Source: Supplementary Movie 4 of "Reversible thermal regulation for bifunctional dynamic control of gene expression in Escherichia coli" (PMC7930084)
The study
The authors build a gene circuit in E. coli, based on the heat-sensitive repressor CI857 and a second repressor, PhlF, designed to drive one gene at lower and another at higher temperature within 30-37 °C. They apply it to colony patterning, cell morphology and biopolymer production.

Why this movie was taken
It belongs to a constant-temperature test. E. coli JM109SGL carries constructs 145+221, in which the switch controls mreB (cell skeleton gene) and ftsZ (cell division gene). This movie is the 33 °C condition; companion movies show 30 and 35 °C. Cells were grown for 12 h in liquid LB, then sampled and imaged. The movie is a series of about 10 randomly selected still fields used for measuring cell length, not a time-lapse, so changes between images are changes of field. Transmitted-light greyscale, single panel, no fluorescent marker. The printed scale bar is 10 µm (the supplement's text says 2 µm). Dark or irregular objects are not identified by the paper.

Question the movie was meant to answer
What shape and length do these cells have when grown at 33 °C, and how much do they vary?

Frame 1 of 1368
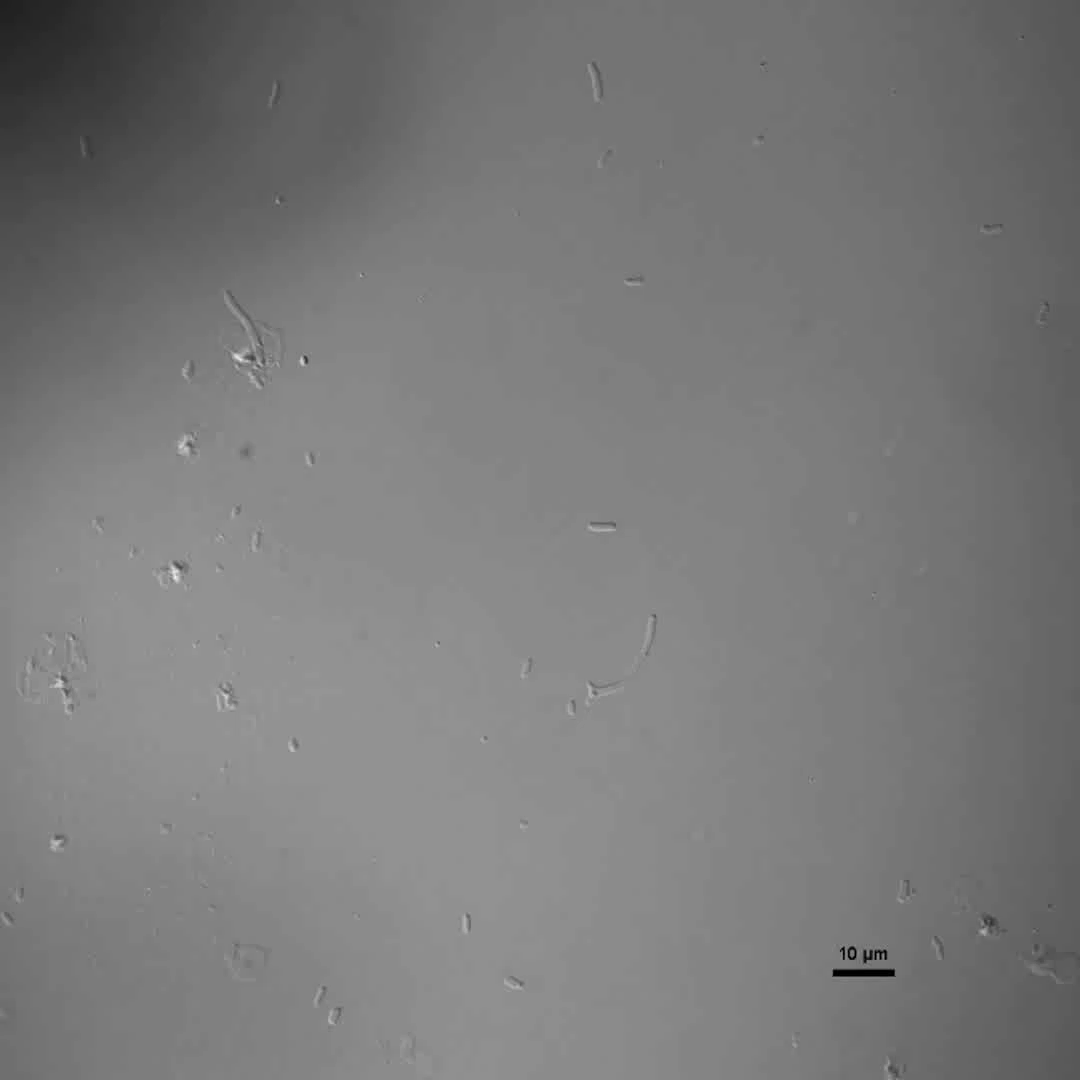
These E. coli set their shape by balancing wall elongation against division. In E. coli generally, MreB, an actin relative, helps direct new peptidoglycan into the side wall and keeps the cell a rod, while FtsZ, a tubulin relative, assembles the midcell ring that builds the septum. Cells depleted of MreB round up and cells depleted of FtsZ form filaments; extra copies of mreB have been reported to lengthen cells, but strong MreB overproduction widens them (PMC7029139). Extra FtsZ tends to shorten cells or produce minicells. Here heat-sensitive CI857 loses repression as temperature rises, and PhlF helps give the other gene the opposite response. The experiment asks what length and shape result at 33 °C, inside the switching range, after 12 h of growth.

In this first field, most recognisable cells are separate, straight short rods, roughly 2-5 µm by the printed bar, so rod shape and division are largely intact. A few are longer: one rod reaches about 6-7 µm, and an elongated cell of at least 12 µm runs into an irregular clump. A curved, thread-like form could be a filament or cells joined end to end, since its middle is faint. The population is therefore mixed, probably because circuit output differs between cells, though one still field cannot show that. The clumps may be lysed cells or medium residue and say little about length.

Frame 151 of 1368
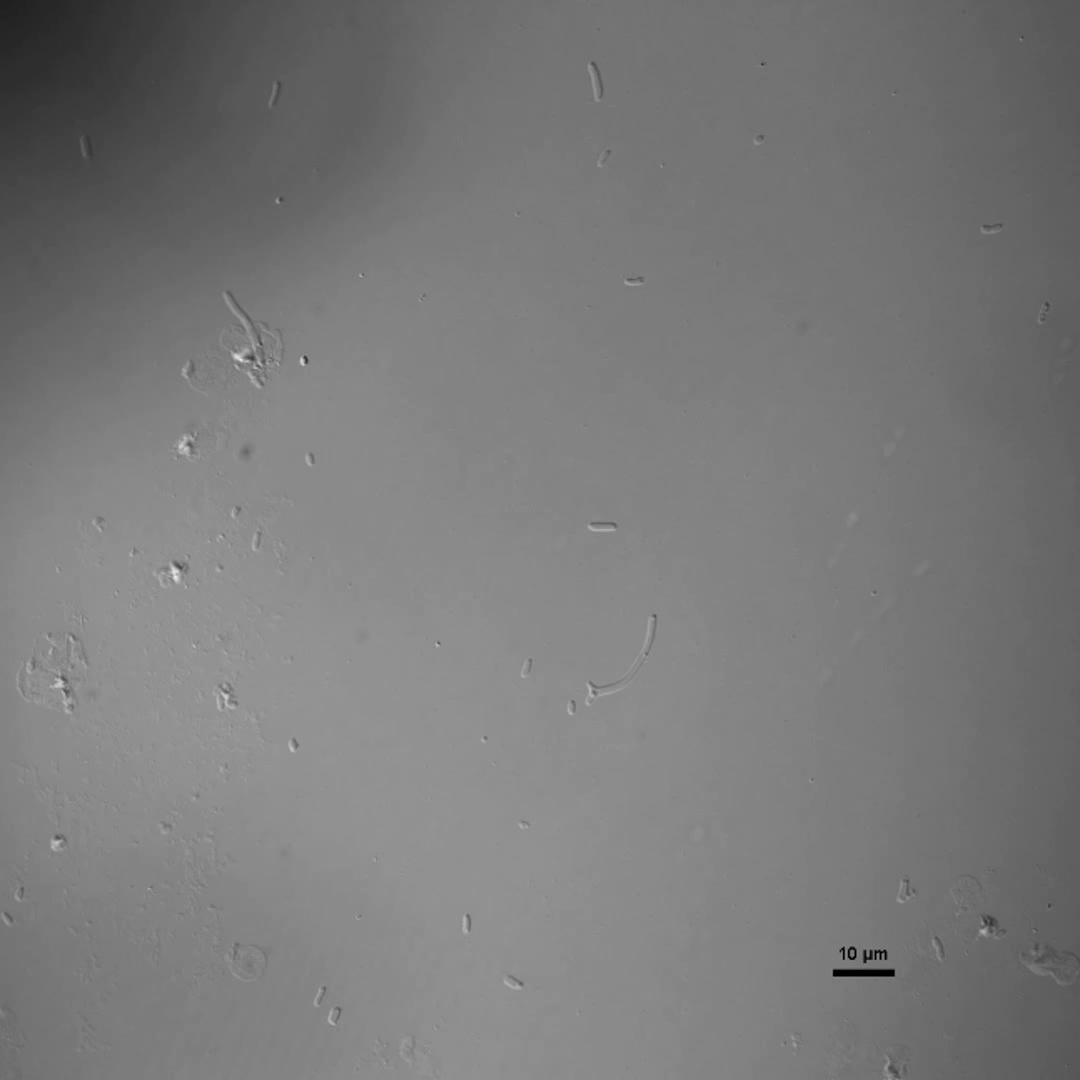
The bacteria do not change over this interval: it is the same still field, and every cell keeps its place and length, so this says nothing about growth or division in progress.

The finer detail now visible settles only part of an earlier doubt. The curved thread's outline is continuous through its middle, where the faintness was a video compression effect, and it runs about 18 µm along its arc at a nearly even width. About a third of the way along, however, a dense spot sits at one edge and stays there. It could be an incomplete septum, condensed contents, or the meeting point of a cell of about 7 µm and one of about 11 µm. If it is one filament, its side wall kept elongating while septation lagged, probably because its MreB-FtsZ balance did not support a fully working division ring, though neither protein is visible. Its forked end could be an abnormal pole or a small cell or debris stuck there.

Short rods of 2-5 µm lie nearby, so at 33 °C most cells here still appear to divide, while a minority are much longer.

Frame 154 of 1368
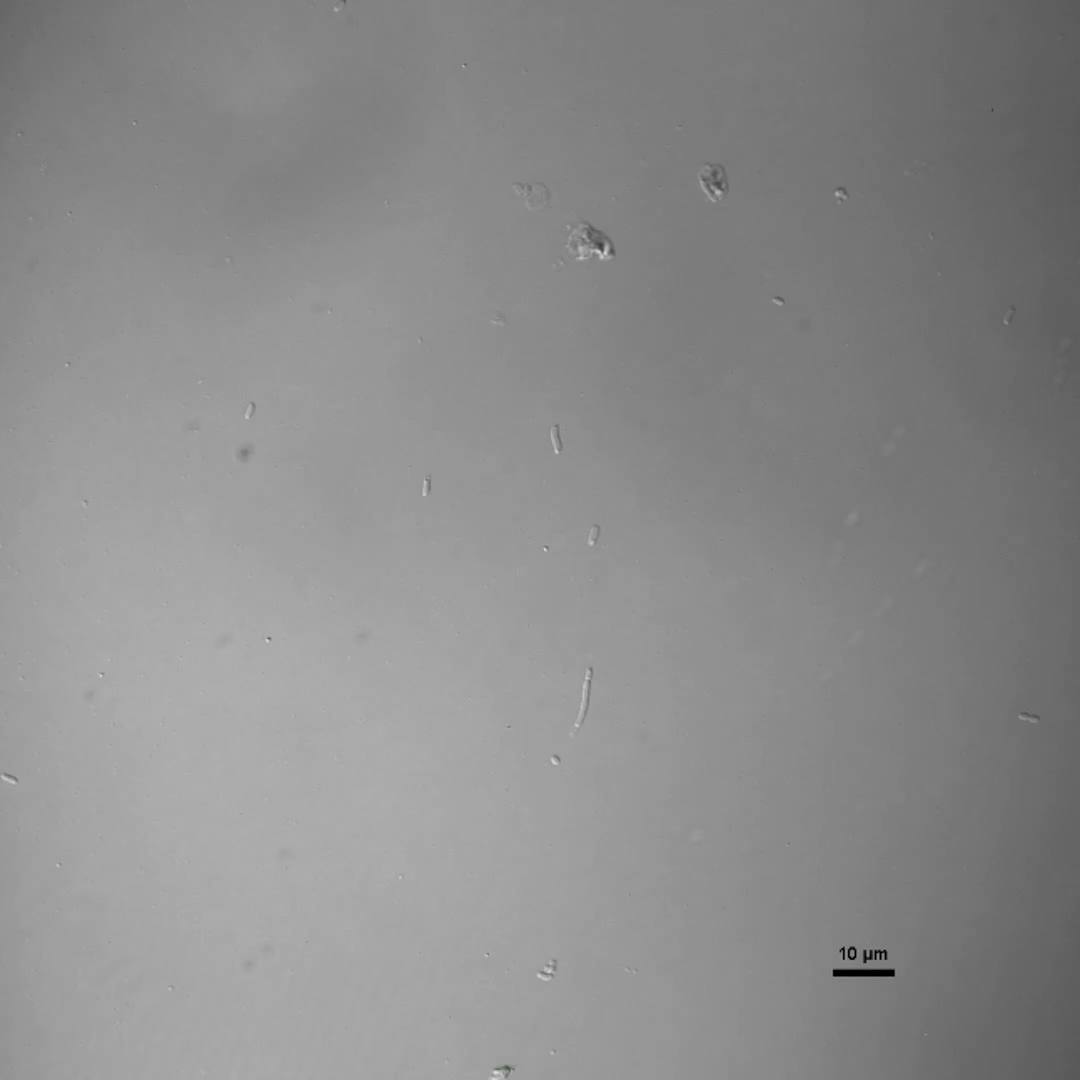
This is a different sample of the same 33 °C culture, so the long, curved filament has not shortened or divided; other cells have replaced it. The mixture of lengths recurs: most recognisable cells are separate short rods of about 2.5-5 µm by the printed bar, alongside one much longer, gently bent cell of about 10-11 µm.

That second long cell makes the first field's filament less likely to be an isolated oddity, and supports a population in which most cells complete division while a few keep elongating. The long cell shows no clear midcell constriction, but a faint mark near one end could be an off-centre septum, a join to a small cell, or uneven cell contents. One short rod appears pinched near its middle, consistent with a division site at the normal place. A rounded body near the long cell could be a minicell or debris. Cell-to-cell differences in MreB-FtsZ balance probably contribute, though neither protein is visible.

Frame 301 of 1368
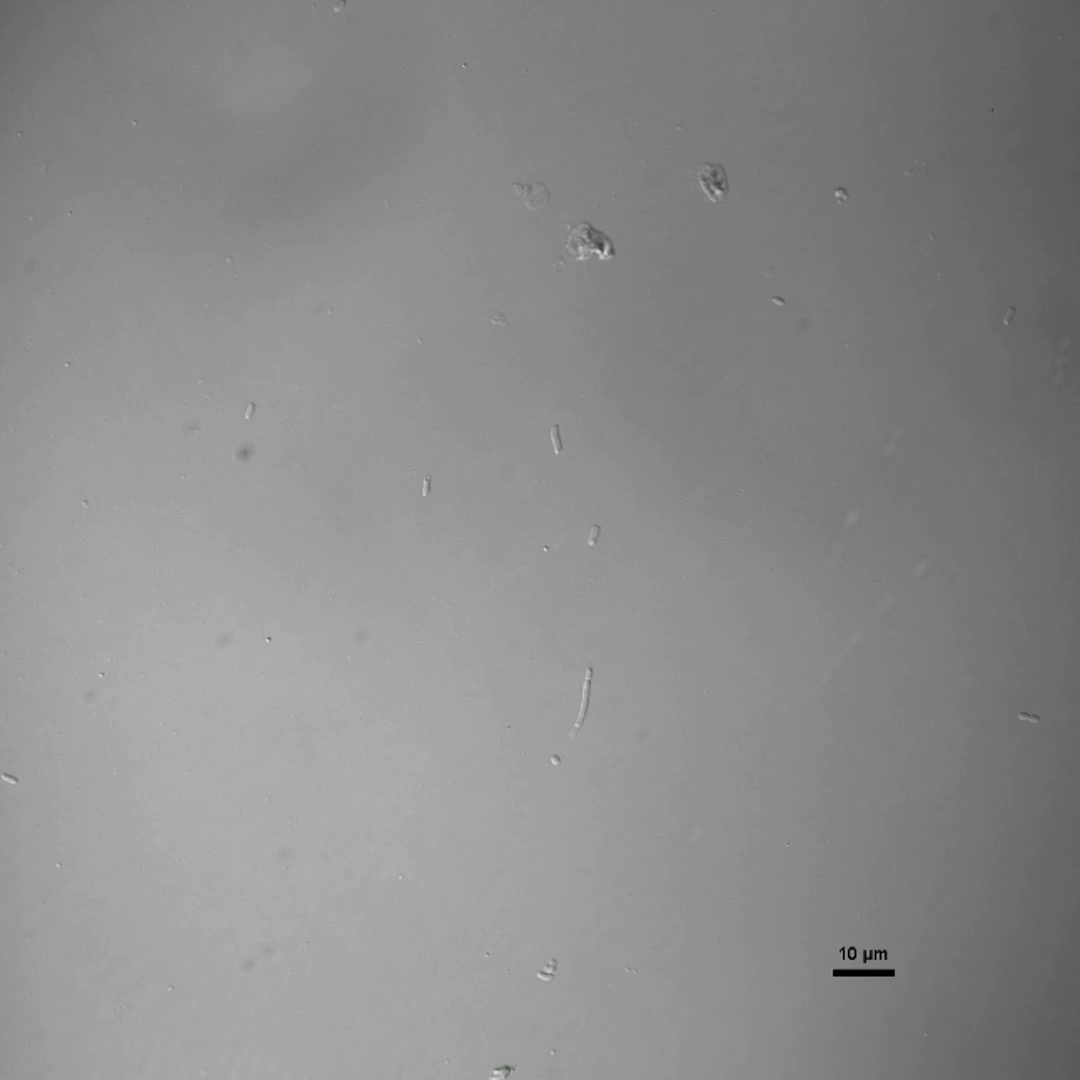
The bacteria show no growth, division or movement here because this is the same still field of the 33 °C culture, with every cell keeping its place and length.

The long cell's mark near one end persists as the compressed image sharpens, so it is probably a real feature and not a video artefact. A similar spot lies near the opposite end, where the cell tapers into a faint tip. Paired marks near the poles could be off-centre septa, which would cut off small end cells and leave a long middle, or dense material at the poles; without a membrane or FtsZ label, these cannot be separated. The short rod's midcell pinch also persists, which supports a normally placed division site in that cell.

Several blurred, elongated shapes should not be counted as cells: they lie at the same positions as in the first field, although every bacterium has changed, so they are marks in the optics.

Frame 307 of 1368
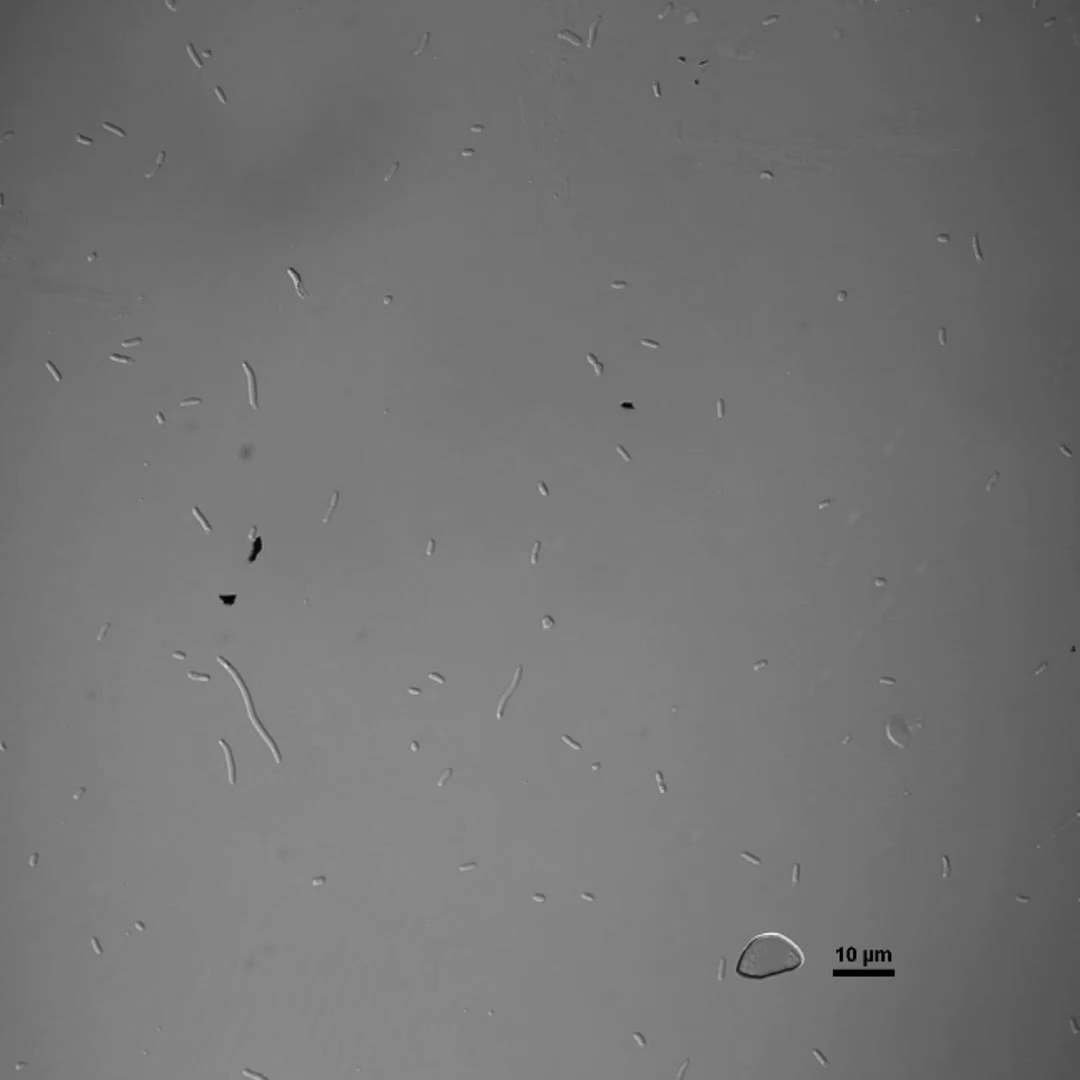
The culture again shows a wide spread of lengths at 33 °C, now in a much denser field: a different sample, so no cell has grown or divided between the images. Among several dozen separate cells, most are rods of about 2-4 µm, so division still works in the majority. A few gently curved cells reach about 7-10 µm, and one filament extends about 20 µm.

The filament keeps a nearly even width and shows no clear constriction, fitting continued side-wall elongation without completed septation. The intermediate cells suggest a graded long tail rather than two sharply separate classes, probably from uneven circuit output on top of normal cell-cycle variation. One short cell has a midcell pinch, consistent with division. Very short, rounded bodies could be minicells, but also end-on rods or debris.

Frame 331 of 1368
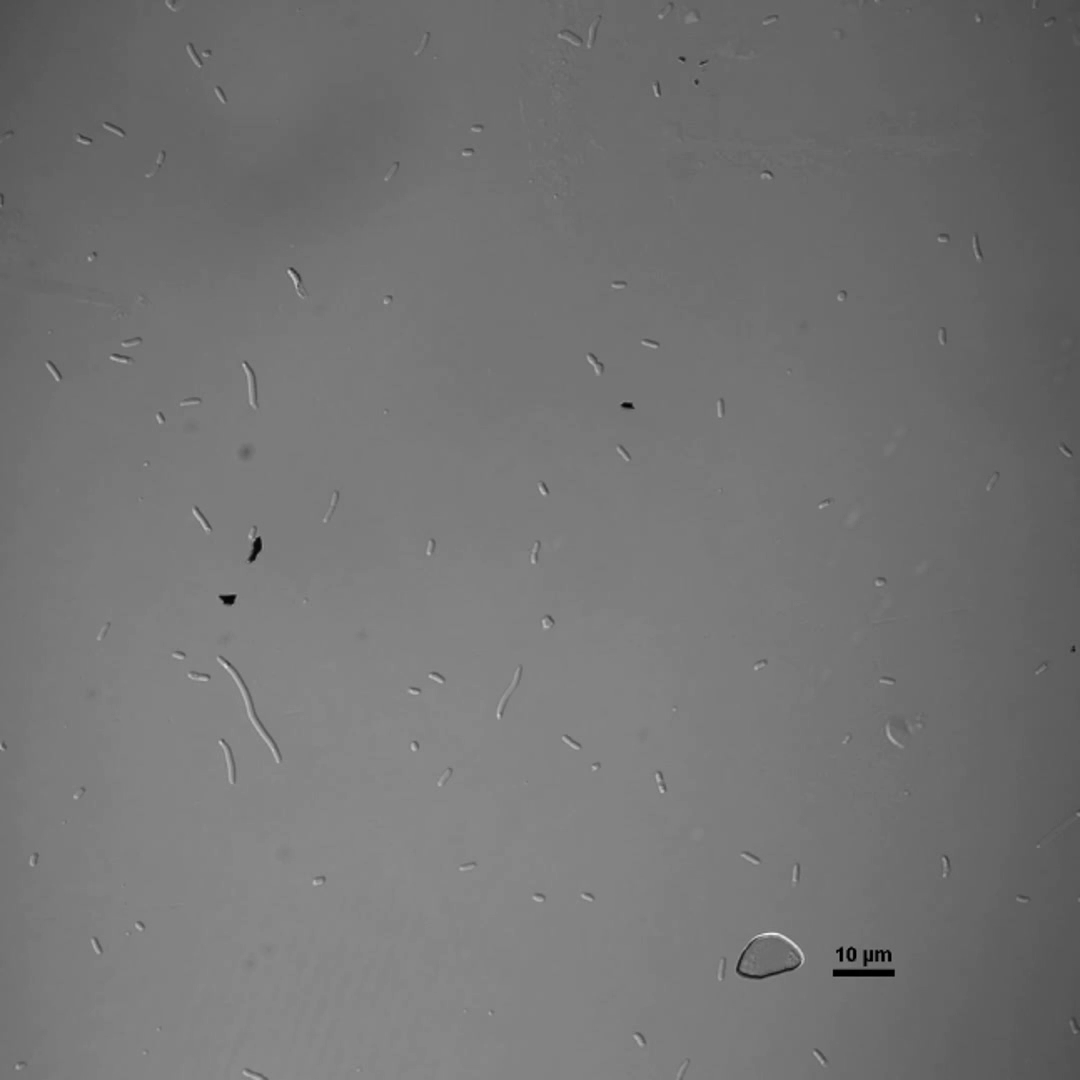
The bacteria show no growth, division or movement here, because this is the same still field of the 33 °C culture and every cell keeps its place and length. The filament of about 20 µm still shows no clear constriction as the image sharpens, so a missed septum is unlikely to be hidden by compression, though a thin one that does not indent the wall could escape this unlabelled view.

The filament is also about as wide as the short rods beside it, within roughly 0.1 µm. In other work, E. coli that lose MreB round up, and strong MreB overproduction roughly doubles midcell width (PMC7029139), so this narrow, even shape suggests that side-wall control still works and that division is what has lagged. Too little FtsZ activity fits that most simply; a modest MreB excess that hinders division without widening the cell cannot be ruled out. The short cell's midcell pinch persists too, so neighbours in the same culture probably do still build division sites.

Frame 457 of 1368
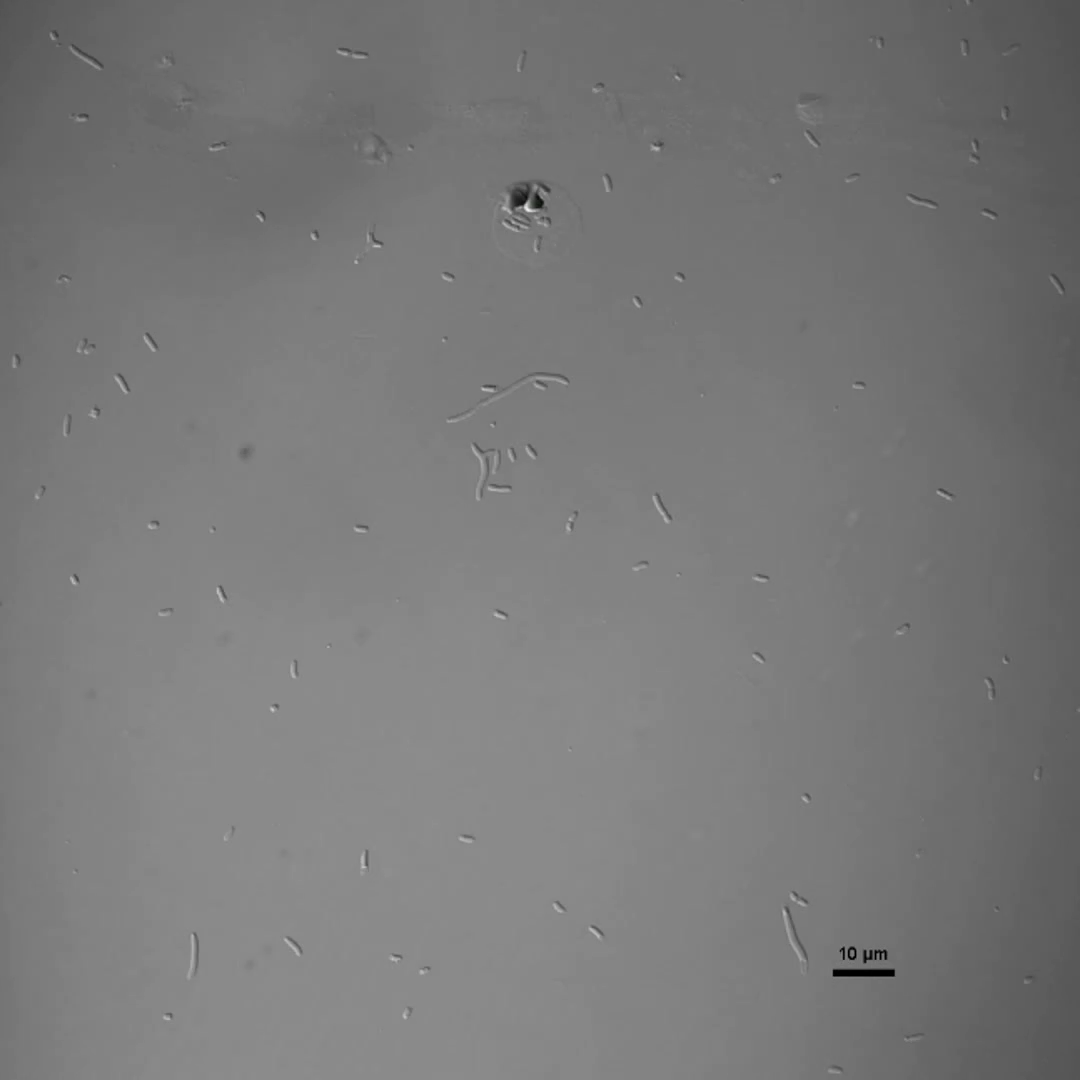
The 33 °C culture repeats its pattern of mostly dividing short rods plus a few very long cells. This field adjoins the last one and shares a narrow edge strip with it, where the same few rods reappear unmoved, so the two are neighbouring views of one preparation and no cell has grown or split between them. Most separate rods are about 2-4 µm, several reach 5-8 µm, one near the scale bar is about 11 µm, and one very long form runs about 21 µm along its arc.

Forms near 20 µm have now appeared in three of four fields, so they look like a regular minority outcome, probably of cells whose MreB-FtsZ balance delays septation. This one narrows abruptly about 6 µm from one end, so it may be a filament dividing off-centre, or a cell of about 6 µm joined to one of about 15 µm; a sharp kink could look similar. Elsewhere, two short rods joined end to end look like a cell late in division.

Below the filament, a curved cell of about 9 µm has a forked end, recalling the first field. In other work, disturbed FtsZ or wall synthesis can branch E. coli, but short cells crowd this one, so a cell stuck to its pole is equally plausible.

